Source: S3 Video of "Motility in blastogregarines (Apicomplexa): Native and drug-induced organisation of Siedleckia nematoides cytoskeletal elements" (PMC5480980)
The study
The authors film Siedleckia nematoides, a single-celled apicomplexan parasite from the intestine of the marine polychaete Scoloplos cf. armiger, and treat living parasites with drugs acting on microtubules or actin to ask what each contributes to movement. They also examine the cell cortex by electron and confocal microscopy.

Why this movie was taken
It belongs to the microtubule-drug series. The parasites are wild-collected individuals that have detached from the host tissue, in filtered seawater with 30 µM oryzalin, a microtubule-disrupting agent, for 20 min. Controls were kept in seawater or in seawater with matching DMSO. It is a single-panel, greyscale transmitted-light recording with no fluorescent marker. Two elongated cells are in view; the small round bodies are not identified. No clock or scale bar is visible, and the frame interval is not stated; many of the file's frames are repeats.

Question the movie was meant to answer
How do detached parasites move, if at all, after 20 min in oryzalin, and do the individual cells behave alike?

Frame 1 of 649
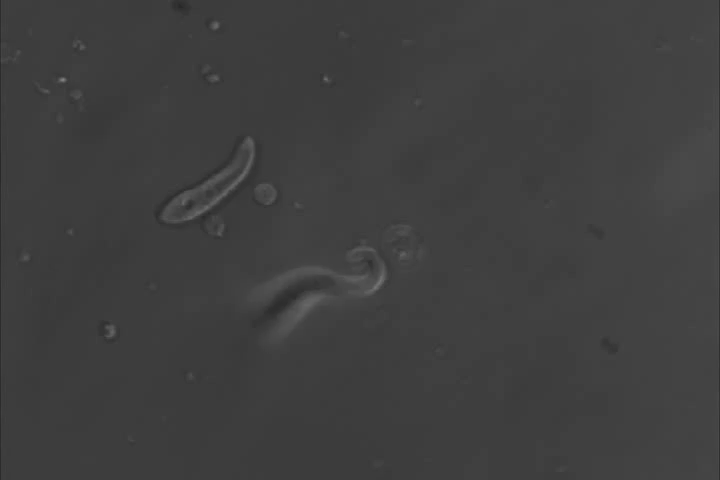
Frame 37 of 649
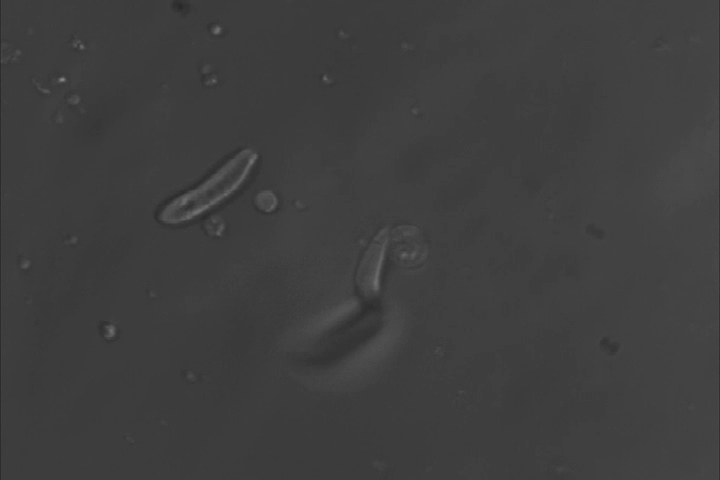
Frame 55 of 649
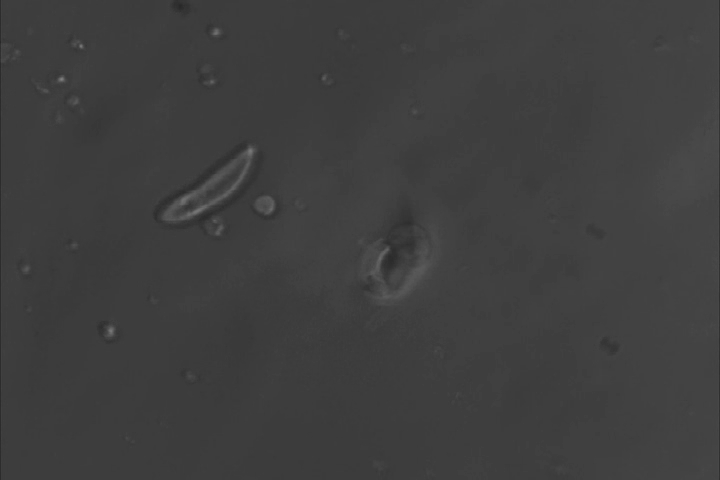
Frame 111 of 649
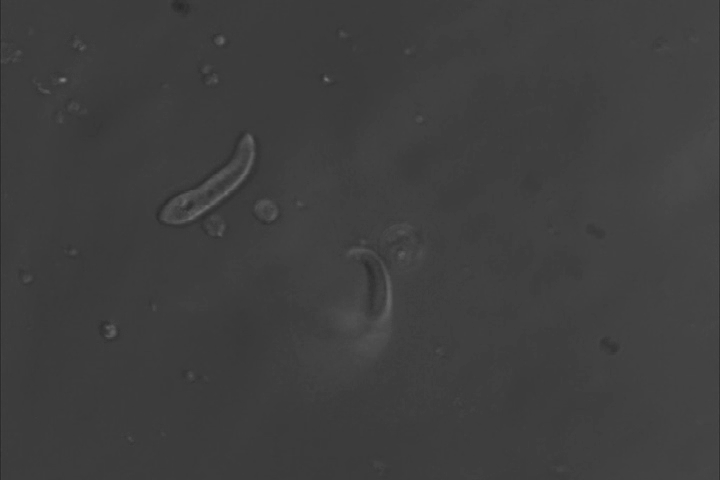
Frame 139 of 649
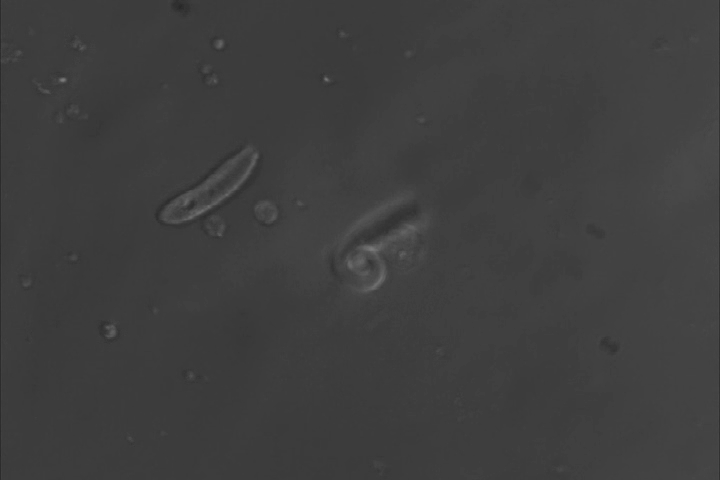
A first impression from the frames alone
The beat alternates strong and weak on both sides, with a true repeat every second cycle. Seen: deep U folds near frames 71, 195, 333, 453 and 583 are separated by a tight coil (139, 395, 645) or an open hook or S (1, 253, 519). The U folds alternate too. Those after a hook (74, 332, 589) extend the free end into focus, while those after a coil (197, 460) stay foreshortened and blurred. U-to-U intervals containing a coil (about 124 and 120 file frames) look slightly shorter than those containing a hook (about 138 and 130). Inference: each stroke seems to depend on the one before. This could be a period-doubled oscillator, or one long three-dimensional cycle in which the bending plane rotates or the body twists and untwists. The background mentions no such memory. Only about two and a half long cycles are available, so the pattern is suggestive.

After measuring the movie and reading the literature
One drugged parasite repeats every second swing
In one worm-like gut parasite filmed in a microtubule drug, body posture repeats every second swing rather than every swing over two and a half repeats, a pattern not found in four other cells tested the same way, and flat images cannot tell a long three-dimensional beat from a stroke that remembers the one before.

Siedleckia nematoides is a vermiform apexed parasite that swings and twists while held near one end. In the oryzalin movie the active cell stays curled at one end beside a round body and sweeps the rest around. The first reader saw posture repeat at every second swing. In this one cell that is right. Held frames removed, posture similarity is 0.10 after one swing and 0.38 after two. Cutting at measured turning points and allowing time warping gives 0.23 for odd and 0.45 for even separations. All five U folds alternate in direction and sharpness, and six hook/coil events alternate.

The record is short: two and a half long cycles. Some single-pose comparisons go the other way, such as U2-U3 at 0.62 against U2-U4 at 0.58, and the hooks and even folds drift. 'Strong and weak' is not supported as amplitude, because the blurred folds reach slightly further in projection (93-95 against 84-87 px).

What would decide the cause cannot be run: there is no depth imaging, no long recording, no DMSO movie and no S3 clock. Other cells were tested like for like. None of four alternates from full cycle to full cycle: two untreated attached cells in S1 and two cells in S4. S6, a patch of several cells, shows none; S2 and S5 could not be tested. An apparent alternation in the right S1 cell vanished when a moving neighbour was excluded. The left S1 cell has unlike left and right half-strokes, but that is the ordinary two-sided swing, whereas each S3 half already swings both ways.

So the repeat is real in 1 of 1 active cell here and 0 of 4 elsewhere. My preferred reading, at about 55%, is one long three-dimensional swing-and-twist cycle, since what alternates is direction and focus. It is inference: my signed-focus test failed. True period-two dynamics (about 20%) and slow rotation near 2:1 (about 15%) remain. A drug effect is untested, because dose, attachment and preparation differ between the compared cells.

The source paper names this motion 'oscillating movement' and counts beats; the passages, Table 3 and Figs 1, 5 and 7 do not describe the two-swing repeat. Selenidium and Siedleckia papers describe coiling and twisting only in words. Tens of cycles in several focal planes, in control, DMSO and oryzalin cells, would settle it.

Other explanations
1. True period-two rhythm (stroke memory), about 20%. For: even/odd difference in all S3 tests; absent in 0 of 4 other cells, so it is not simply the ordinary gait as sampled here. Against: 2.5 long cycles, 1 cell; a single long cycle fits equally; drift. No test here separates them.

2. Slow rotation or precession of the anchored cell happening to be near 2:1, about 15%. For: U2 to U4 turns from 43 to 9 deg and hooks drift. Against: U1 and U3 agree (98, 99 deg; similarity 0.78).

3. Contact with the round body or slide deflecting alternate strokes, about 8%. For: the curled end stays beside the body throughout. Against: contact alone does not explain alternation. Untested.

4. Chance order or video artefact, about 2%. Held frames were removed, and the round body drifts steadily, so no segment is spliced in twice.

Oryzalin as the cause is untested: 1 of 1 active cell at 30 uM, 0 of 2 seawater cells, 0 of 2 S4 cells at 10 uM; preparation, attachment and animals differ.

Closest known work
Nearest: PMC5480980 (source, opened), which names the same cell's 'oscillating movement'; left as new is only that posture repeats at every second swing, in one cell.

PMC5669490 (opened at motility passages): Selenidium pendular, bending-twisting, and quick coiling and uncoiling with some helical twisting; similar movement in words, no beat-to-beat analysis.

PMC11500723 (opened at motility passages): a new Siedleckia species 'moves by bending and twisting'; no beat analysis.

PMC8075587 (opened): Euglena flagellum with a non-planar periodic beat; an analogue for a 3D single cycle, in a different organelle.

PMC6737910 (not opened, abstract opening): multifocal 3D imaging of flagella, a method that could settle this.

One search on period-two body bending in protists returned nothing relevant.

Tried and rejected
- My earlier use of S1 left as a repeat of the pattern: withdrawn. Half-beats differ because one is left and one right; full cycles do not alternate (0.52 odd, 0.49 even). In the half-beat test, the even-lag preference also broke down beyond lag 6, several of the 14 of 15 'wins' were tiny (for example 0.00 vs 0.05), and 16 alternating L/R extensions are partly guaranteed because maxima and minima of one signal alternate.
- An apparent alternation in S1 right (0.375 odd, 0.475 even; 10/11) survived a sub-sample timing check but came from a neighbour in the lower right of the box: cell-only 0.517 vs 0.536, neighbour-only 0.029 vs 0.316, parity rank 263 of 1716. Two poses picked from the contaminated box are therefore not used; cell-only, three phases still lean to even by 0.03-0.05.
- A 0.456 rhythm ratio in S1 left: explained by slower middle cycles.
- Signed brightness as above/below focus in S3: failed.
- Footprint area as a clock in S1 left peaks at 42 frames, a quarter of the 165 cycle, so 'one beat' depends on the measure.

